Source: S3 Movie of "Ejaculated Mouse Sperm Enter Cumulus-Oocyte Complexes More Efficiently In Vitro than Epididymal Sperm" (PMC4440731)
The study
The authors compare CD1 mouse sperm recovered from the uterus after mating (ejaculated, exposed to male accessory gland secretions) with sperm taken directly from the cauda epididymis (not exposed, many still carrying a cytoplasmic droplet on the flagellum). They examine movement, behaviour at surfaces, capacitation and entry into cumulus-oocyte complexes.

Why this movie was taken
It shows the epididymal sperm in the comparison of swimming behaviour on coverslipped glass slides, in capacitating medium containing BSA. These observations preceded the authors' decision to coat slides and coverslips with agarose. There is one panel, in greyscale transmitted light without fluorescent labels; the motility methods describe a 10x negative phase contrast objective and video at 60 frames/s. The incubation time of this sample is not stated. The printed clock runs from 12:21:01:39 to 12:21:06:42, about 5 s if the last digits are hundredths of a second. No scale bar is given.

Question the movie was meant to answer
How do epididymal sperm behave on a glass slide: do they swim, attach to the glass or both, and if they attach, by which part?

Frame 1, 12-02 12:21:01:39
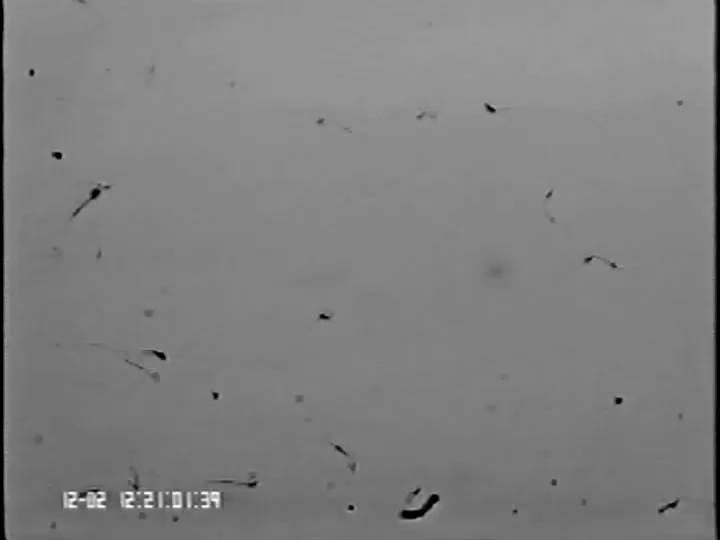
These are mouse sperm from the cauda epididymis, which have finished maturing but have never met accessory gland secretions. Each cell has a hooked head carrying the DNA and acrosome, a midpiece packed with mitochondria, and a long principal piece. Dynein motors burn ATP to slide the axonemal microtubules, and the resulting bends push the cell forward. In capacitating medium, albumin draws cholesterol from the plasma membrane, and in other work this helps prepare sperm for vigorous, calcium-dependent hyperactivated beating. The test here is mechanical as well: bare glass can hold a cell whose surface sticks to it, so where the cell is pinned decides whether its beat produces travel or only pivoting.

At this moment the sperm are sparse and mostly separate, with heads pointing in various directions. Several flagella are curved and others nearly straight, and some cells are sharp while others are blurred, so the cells lie at different depths, not all against one surface. A few sperm show a second dense body along the flagellum, possibly a retained cytoplasmic droplet, though a bend seen end-on could look similar. Small round bodies may be shed droplets or debris. One frame cannot separate swimmers from attached cells; that requires seeing which part of each cell stays fixed.

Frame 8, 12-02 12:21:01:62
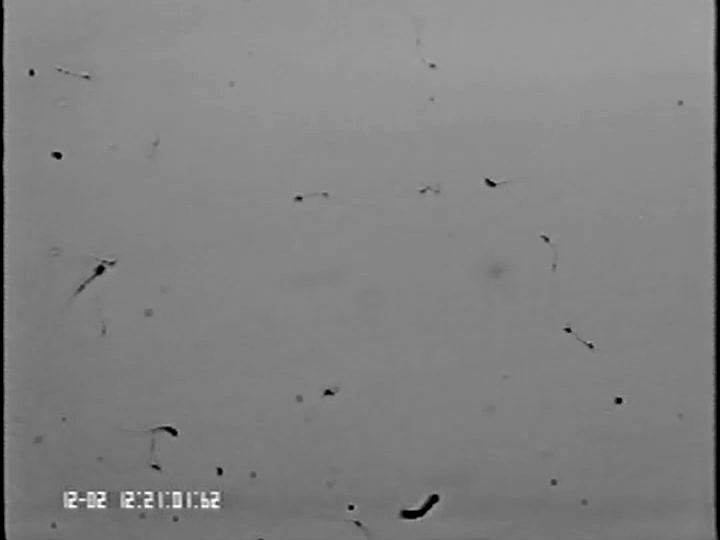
The sperm split into two behaviours, travelling and holding position, once a shared displacement is subtracted. Nearly all cells, and one small round body among them, shift together by almost the same distance in 0.23 s. Flow in a thin chamber would carry cells at different depths at different speeds, so this is probably the slide being moved, not swimming.

Relative to their neighbours, three sperm advance head-first, two in the right half of the field and one nearer the centre, so their flagellar bends are producing thrust. Several others keep their mutual spacing, as expected if they are stuck to the glass, although the interval is too short to exclude weak or slow swimmers. One sperm at lower left swings its flagellum through a large angle while its head shifts little, which could be pivoting at an attachment or simply turning; the attached part is not yet identifiable.

The earlier note's round bodies need revision: those staying put while the cells shift are probably dirt on the optics, not shed droplets.

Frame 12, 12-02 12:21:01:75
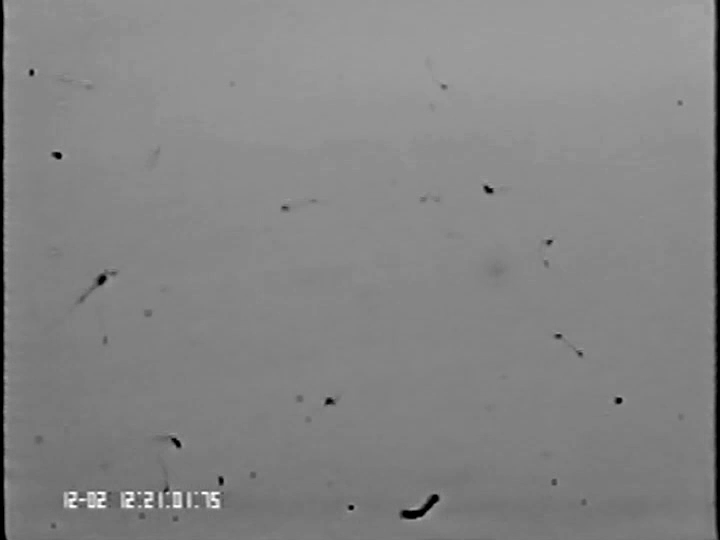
The free sperm complete roughly one bend reversal and return in 0.13 s, which suggests a beat near 8 Hz, although sparse sampling could hide faster cycles. In the central swimmer and the lower of the two at right, the curved flagellum flips to the opposite side midway, then swings back. After the continuing shared drift is subtracted, both heads end farther forward, as expected when dynein activity alternates between opposite sides of the axoneme and sends bends down the tail. The upper right sperm also advances, and another at the top edge is displaced similarly.

At lower left, a sperm bends sharply near its leading end and then moves away from its neighbour, tail included. If this is the cell noted earlier, it was turning, not pivoting.

Other sperm, including the W-shaped one near the centre, drift together with little shape change. They are probably stuck or immotile, but no attachment site is yet evident. Fainter flagella at the end reflect image contrast, not weaker beating.

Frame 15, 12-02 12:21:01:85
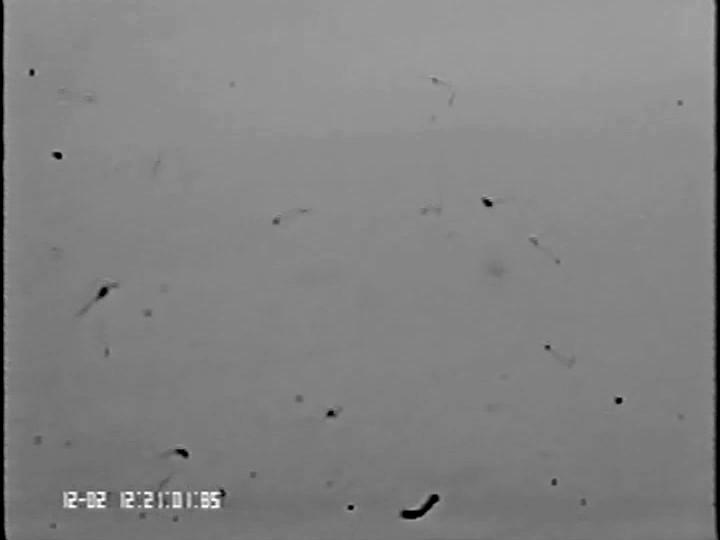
The free sperm keep their thrust going, and one of them now steers as well. Once the continuing shared drift is removed, the central and lower right swimmers each advance head-first by roughly a third of their visible length in 0.10 s. The central flagellum flips its curve and returns, suggesting about 10 Hz and supporting the earlier estimate, still from sparse samples. The upper right sperm moves forward while its long axis swings by about 45°. An asymmetric beat or a roll could produce this turn; one cycle is too little to call it hyperactivation.

The top sperm goes from nearly straight to sharply bent, but its net displacement is unclear, so pivoting remains possible. At lower left, the dark sperm beside the clock tilts its thick front part and creeps forward past its non-swimming neighbours, front leading and tail trailing, as it has since 01:62. It is therefore a slow swimmer and not a cell pinned at its head; weak thrust or drag near the glass could explain the low speed. The W-shaped sperm and other quiet cells still show no propulsion, so they could be stuck or immotile.

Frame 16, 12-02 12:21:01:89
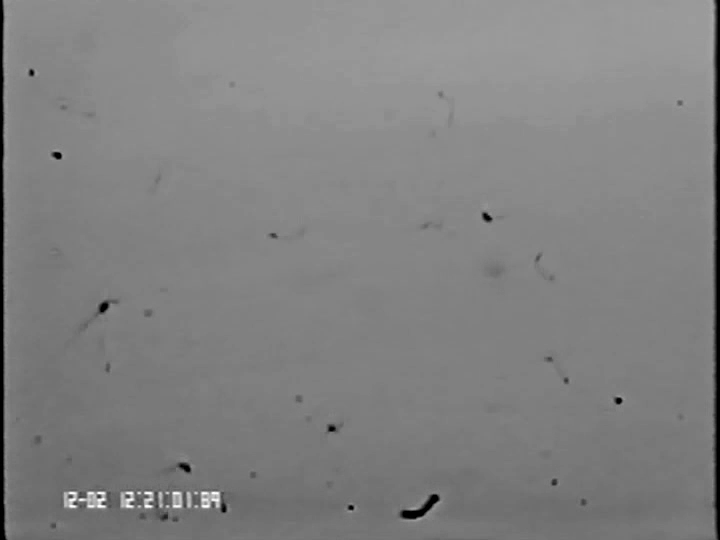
The swimming sperm are caught part-way through a beat, and 0.04 s is enough for a flagellum to reverse its bend. The central swimmer's tail flips its curve to the opposite side while its head edges forward, after subtraction of the shared drift. Its side-to-side alternation since 01:62 fits a beat of roughly 10 Hz, close to the limit of what this sampling can show; activated mouse sperm beat at about 9 Hz in other work [PMC4354980]. The lower right sperm straightens as its head gains a little ground, whereas the upper right one goes from nearly straight to a C. These cells are therefore at different beat phases, presumably because each axoneme switches its active dyneins independently.

The top sperm opens its sharp bend into a smoother arc, so it is actively bending, but a fixed point is still not evident.

The dark sperm beside the clock tilts its thick part only slightly and is too slow to show travel in so short a step. The W-shaped and other dark-bodied sperm show no clear propulsion.

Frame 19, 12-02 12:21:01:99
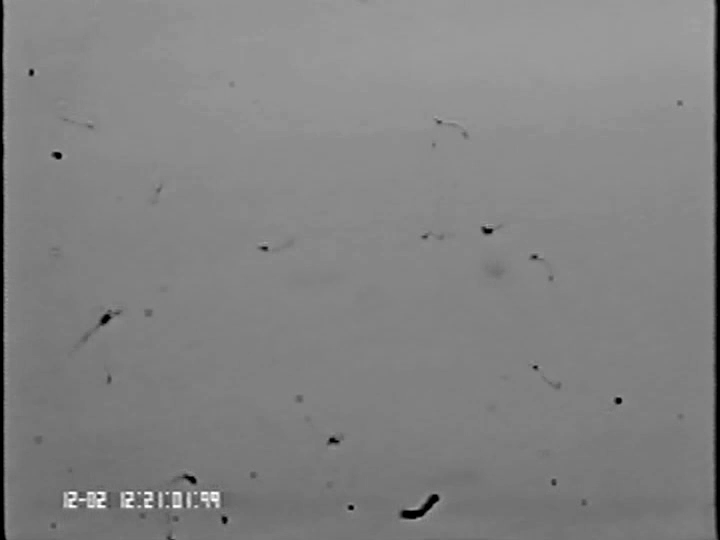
The free swimmers turn bending into travel while several quiet cells show no beat at all. The central sperm advances as its flagellum straightens and curves again, consistent with about 10 Hz. The lower right sperm gains ground while its axis swings and partly returns, a yaw expected when tail bends twist an unheld head. The upper right cell advances as its curve reverses.

The top sperm rotates, then reverses its bend; both ends shift, arguing against a fixed pivot at either end.

The long-tailed sperm at left keeps its dark body and pale tail in the same position and at the same angle. The short projection beside the body looks different mainly in images smeared by the slide movement, so this is not evidence of beating. A sperm held by its head with a live axoneme would be expected to sweep its tail; this one may be immotile, whether or not it touches the glass. The sperm beside the clock flattens its thick part and tilts it again while still creeping forward, so it is bending but not pinned.

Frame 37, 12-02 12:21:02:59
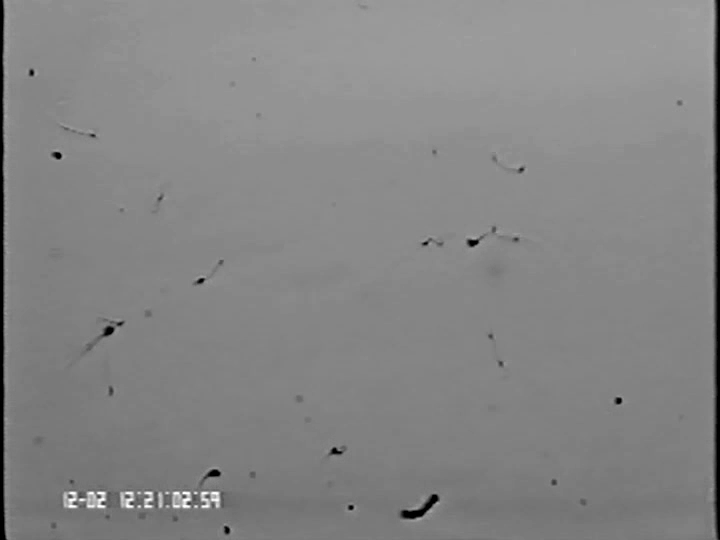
The free sperm now turn many beat cycles into sustained travel. The shared drift fades early in this 0.60 s, and the quiet cells then nearly hold station while four swimmers continue in different directions, which flow could not explain. The central sperm keeps a nearly straight course for about two of its visible lengths, presumably because left and right bends average out. The lower right sperm curves as it advances. The top sperm progresses head-first, settling the earlier doubt about pivoting.

The dark sperm beside the clock leads steadily with its dark front part, tail trailing, at roughly a third of the free swimmers' speed, and its course bends from sideways toward upward. The upper right swimmer closes on another dark-bodied sperm until they overlap; contact is unresolved. That dark-bodied cell creeps toward the W-shaped one with its body in front, so it too is a slow swimmer and is not firmly held.

The long-tailed sperm at left keeps its dark body in place and its tail at a constant angle. The quiet cell itself supplies no beat that would show where, or whether, it is attached.

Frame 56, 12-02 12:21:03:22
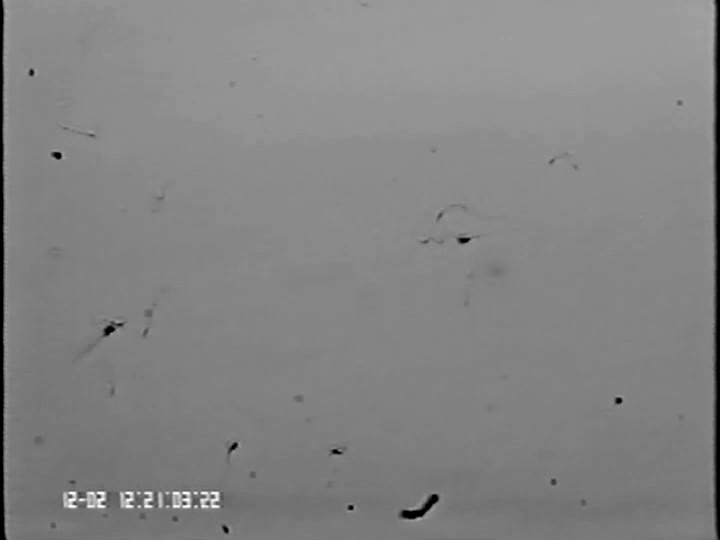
The free sperm are not trapped as they pass quiet neighbours. The swimmer that had overlapped the dark-bodied cell emerges on the far side and keeps travelling toward the W-shaped one, so if they touched, no lasting bond formed; it may have crossed at another depth. The upper and lower right swimmers also continue head-first, and the upper one keeps reversing its bend. At left, a swimmer heading for the long-tailed sperm covers about two visible lengths, then turns alongside it. A more one-sided beat could cause this, though a chance turn or flow around its neighbour is possible.

The sperm beside the clock keeps its slow pace and swings onto a steeper course, turning the same way as before; a persistently one-sided beat would curve the path like this. The dark-bodied cell goes on creeping toward the W-shaped sperm but slows to about half its earlier speed, as added drag or weaker beating would make it.

The long-tailed sperm keeps its body still and its tail at the same angle, so it shows no motility with which to test an attachment. General fading, in moving and quiet cells alike, probably reflects a focus shift.

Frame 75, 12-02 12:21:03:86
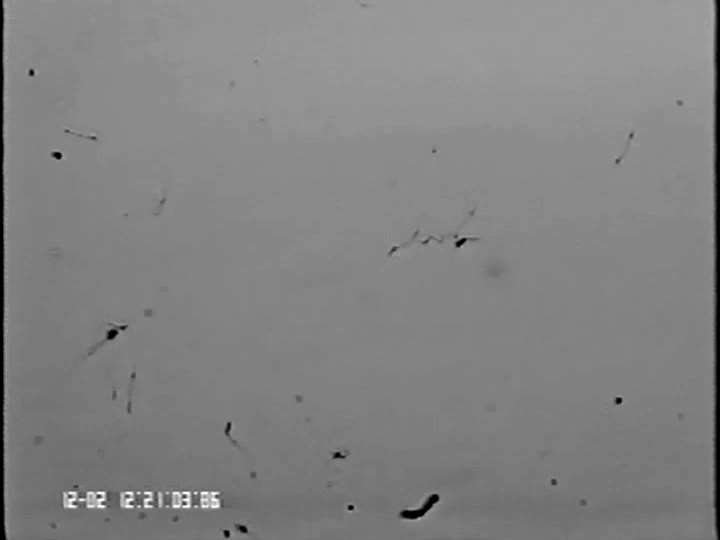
The free sperm keep swimming through a field of nearly stationary cells without being captured. One crosses the W-shaped sperm while reversing its bend and comes out beyond it. A fainter sperm passes the dark-bodied cell from below and appears on its far side. At left, the swimmer leaves the long-tailed sperm behind, so its turn did not lead to attachment. These paths fit weak adhesion or crossing at different depths.

In the left and upper right swimmers, a second dense body stays a similar distance behind the head through several tail shapes. That favours a retained cytoplasmic droplet, probably at the end of the midpiece, over a bend seen end-on; the thinner principal piece may be largely invisible.

The sperm beside the clock goes on turning the same way, now from upward to back across its start, and its tail comes round behind it as the body rotates. In other work, mouse sperm that do not roll about their long axis swim in circles set by their asymmetric beat [PMC4354980], which may be what this slow cell is doing. The dark-bodied cell almost stops as its body nears the W-shaped sperm, tilting in place, so contact or crowding there may be holding it back. The long-tailed cell shifts slightly in the same direction as its quiet neighbours and does not beat, so attachment is not shown.

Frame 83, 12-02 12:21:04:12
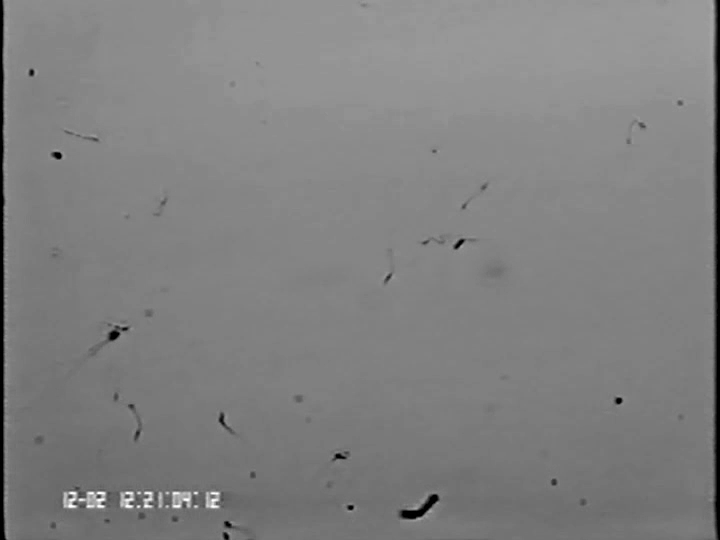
The swimming sperm are steering as well as pushing. The one that crossed the W-shaped cell swings its course by roughly 45° toward the clock side; its head yaws back and forth as it advances, so an asymmetric beat or roll probably adds a net turn. The left swimmer gains most of a visible length while its head sweeps side to side about every 0.10 s, again near 10 Hz. The fainter sperm clears the dark-bodied cell and comes into focus with a second dense body behind its head, another probable retained droplet. The upper right swimmer hooks, straightens and hooks again, making less headway per bend.

The sperm beside the clock still creeps forward along its curved path. The W-shaped sperm stays put.

The long-tailed cell keeps its body and the angle of its tail. Its pale tail varies in visible length as other faint cells gain or lose contrast, so this is a change of focus and not a beat.

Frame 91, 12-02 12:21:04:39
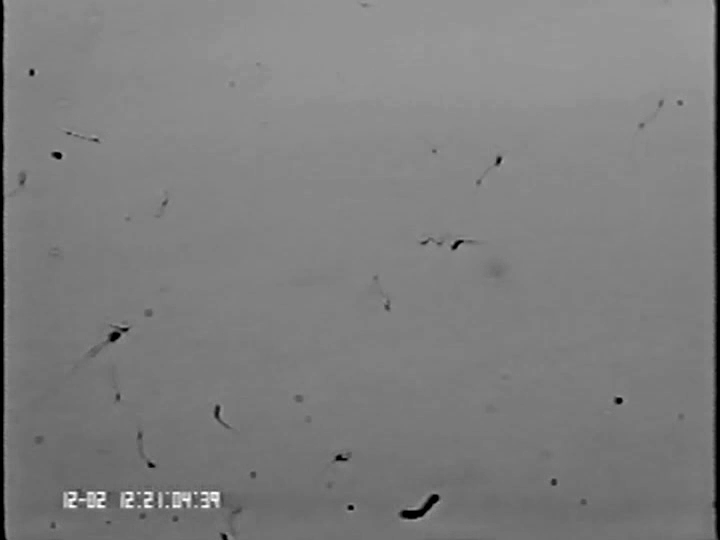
The free sperm are propelling themselves at nearly equal rates: in 0.27 s the four swimmers tracked earlier each advance head-first by about one visible length, in different directions. The left swimmer alternates between a strong bend and a straighter shape about every 0.10 s, again near 10 Hz, while its second dense body keeps its place behind the head, supporting a retained droplet. The upper right swimmer hooks and straightens again but now keeps pace, so its low headway was temporary. The sperm that crossed the W-shaped cell swings back to a steeper course, suggesting its turn was a yaw or brief asymmetry rather than sustained circling.

Another sperm swims in from the left edge. By contrast, the W-shaped sperm stays put, the dark-bodied cell beside it barely moves, and the long-tailed cell shows no beat; the sperm beside the clock still creeps along its curve. No swimmer is captured here, and no cell shows the pattern expected of a live sperm stuck by one part, a fixed point with the rest sweeping around it.

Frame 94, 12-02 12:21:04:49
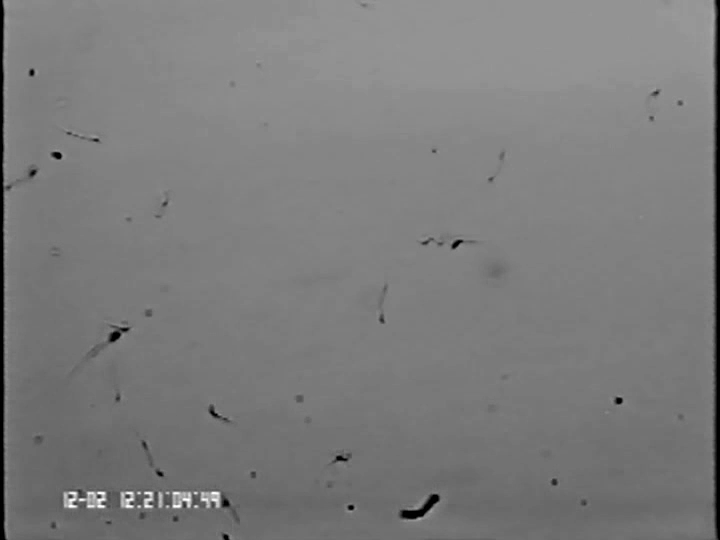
The new arrival from the left edge joins the free swimmers and now shows a second dense body trailing its head, probably another retained cytoplasmic droplet. Similar spacing in several swimmers suggests that much of each visible length is head plus midpiece, with the principal piece poorly seen, so earlier advances measured in visible lengths were probably shorter than whole-cell lengths.

In 0.10 s the swimmers advance roughly a third to half of that length. If a mouse head and midpiece together span about 25–30 µm, this is near 100 µm/s, a rough figure. The left swimmer's rear swings out and partly back; the central one passes through a C and ends straighter, with its axis turned.

The long-tailed cell's tail carries a faint swelling about as far behind the dark body as the second dense body lies behind the head in the swimmers. That makes the dark body more likely to be the head of an ordinary, non-beating sperm, though focus leaves this uncertain. The dark-fronted sperm beside the clock swings its front sideways and gains little ground.

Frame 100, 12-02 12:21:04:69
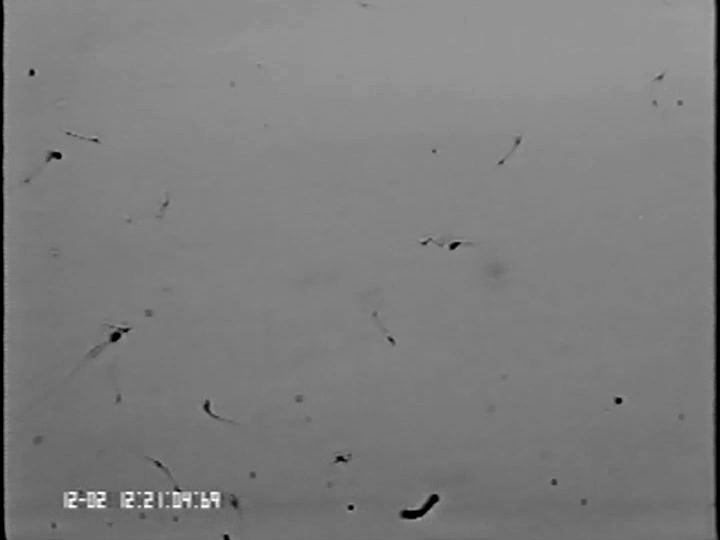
The free sperm keep converting regular beats into steady travel, gaining roughly two-thirds to nine-tenths of a visible length in 0.20 s, in line with the earlier rough speed. The lower left swimmer gives a clean rhythm: its body swings from steep to shallow and back about every 0.10 s, while a second dense body stays at a constant distance behind the head, as a retained droplet would. The central sperm curves into a C, straightens and tilts again, advancing despite this yaw. The newcomer from the left reaches a stationary round body that is probably optical dirt, so the overlap is not evidence of capture.

The dark-fronted sperm beside the clock lifts its front into a sharper hook and moves on at about a third of the free swimmers' speed. It has now turned from heading upward to heading back the other way without a break in its slow pace, which fits one-sided bending under surface drag better than a tether. The long-tailed cell's tail shows farther out as contrast improves but keeps its angle, so it adds nothing about attachment. The W-shaped sperm stays put.

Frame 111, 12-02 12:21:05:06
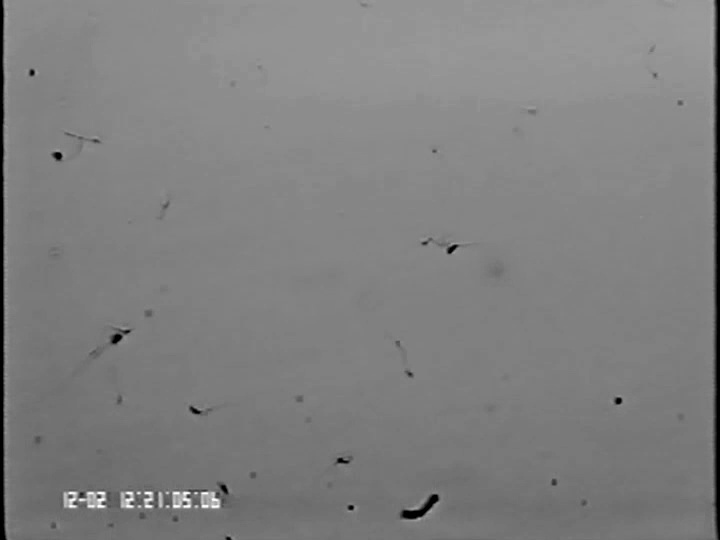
The free sperm keep converting their beat into travel, and the newcomer from the left has passed the stationary round body rather than stopping there. It now overlaps a quiet, straight sperm just beyond; contact is unresolved. The central swimmer advances slightly more than one visible length in 0.37 s, at or just below its earlier rate, as its body tilts back and forth and passes through a bend. The uppermost right swimmer gains about one length in the same way.

Its neighbour nearer the middle of the field fades abruptly while still changing shape and moving forward. Since the quiet cells stay sharp, it is probably swimming out of the focal plane, or rolling, rather than losing its beat. The lower left swimmer runs under the clock, so its fate is hidden.

The dark-fronted sperm opens its hook and its tail comes round behind as it turns further along its slow curve. The dark-bodied cell beside the W-shaped sperm tilts and edges under it. The long-tailed cell is not firmly fixed: since 02:59 it has slipped by about a third of a head-to-droplet spacing, much like other quiet cells and a free particle near it, while the W-shaped sperm has not. That suggests slow drift past the glass, with only the W-shaped cell clearly holding.

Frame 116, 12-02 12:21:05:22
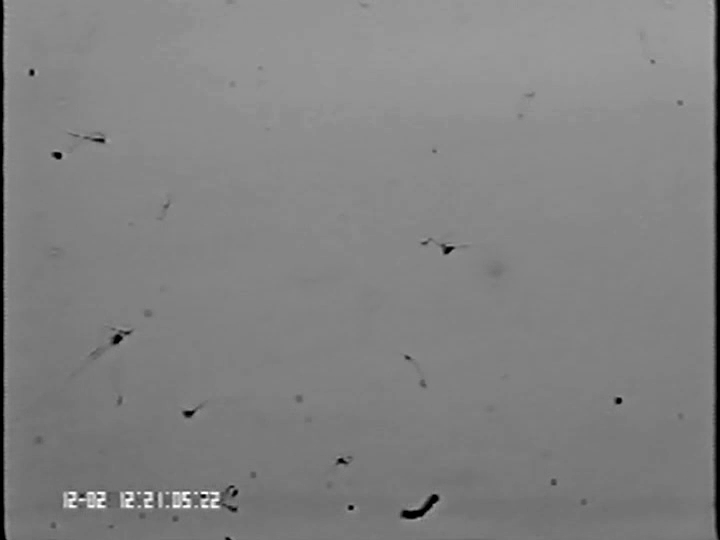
The newcomer at left does touch the straight sperm: its head reaches that cell's head and stops travelling freely, although its flagellum goes on swinging, and the straight sperm is pushed forward by roughly a fifth of a head-to-droplet spacing. Two cells at different depths could overlap without this, so they are mechanically engaged, and the straight sperm is not firmly stuck to the glass.

The other free sperm keep their earlier pace. The central one gains about half a visible length in 0.16 s; its body swings from steep to shallow, bends sharply, then returns near its first tilt, roughly one yaw cycle. The faded right-hand swimmer remains faint, yet its two dense bodies swing around each other and move forward, so it is still beating; this supports lost focus rather than a failing axoneme.

At the clock's edge two sperm overlap, one of them folded into a tight hairpin with little net travel. Strong bending without progress suggests deep, one-sided bends or a hindered cell, but the clock hides part of both.

The dark-fronted sperm flexes and keeps its slow curving course. The long-tailed cell shows no beat.

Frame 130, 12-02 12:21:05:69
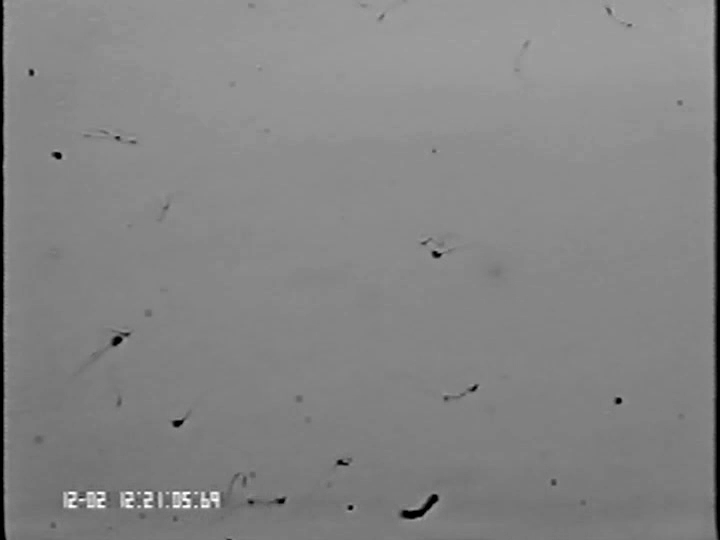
The newcomer at left is held up against the straight sperm for about 0.4 s in all and then pulls away ahead of it. While engaged it keeps beating, drags the straight cell forward by nearly half a head-to-droplet spacing in this interval, and turns it almost level; once it moves ahead, the straight cell stops. Loose, brief cell-to-cell attachment of mouse sperm is known from other work [PMC4354980], though simple pushing would also do this. The passive cell plainly is not anchored by its head.

At the clock's edge the two cells separate. One, probably the lower left swimmer, emerges head-first with a second dense body behind its head. The other folds into a hairpin, opens and folds again about every 0.18 s, near 5–6 Hz, to the same side each time, with little travel. Such slow, deep, one-sided bends resemble hyperactivation; no fixed point is evident.

The central sperm flips its curve repeatedly and gains about 1.5 visible lengths, veering along a shallower course. The faded right-hand swimmer darkens mid-interval and pales again while advancing, supporting movement through focus.

The dark-bodied cell slides beneath the W-shaped sperm, body leading, at roughly a quarter of free-swimming speed. The long-tailed cell shows no beat.

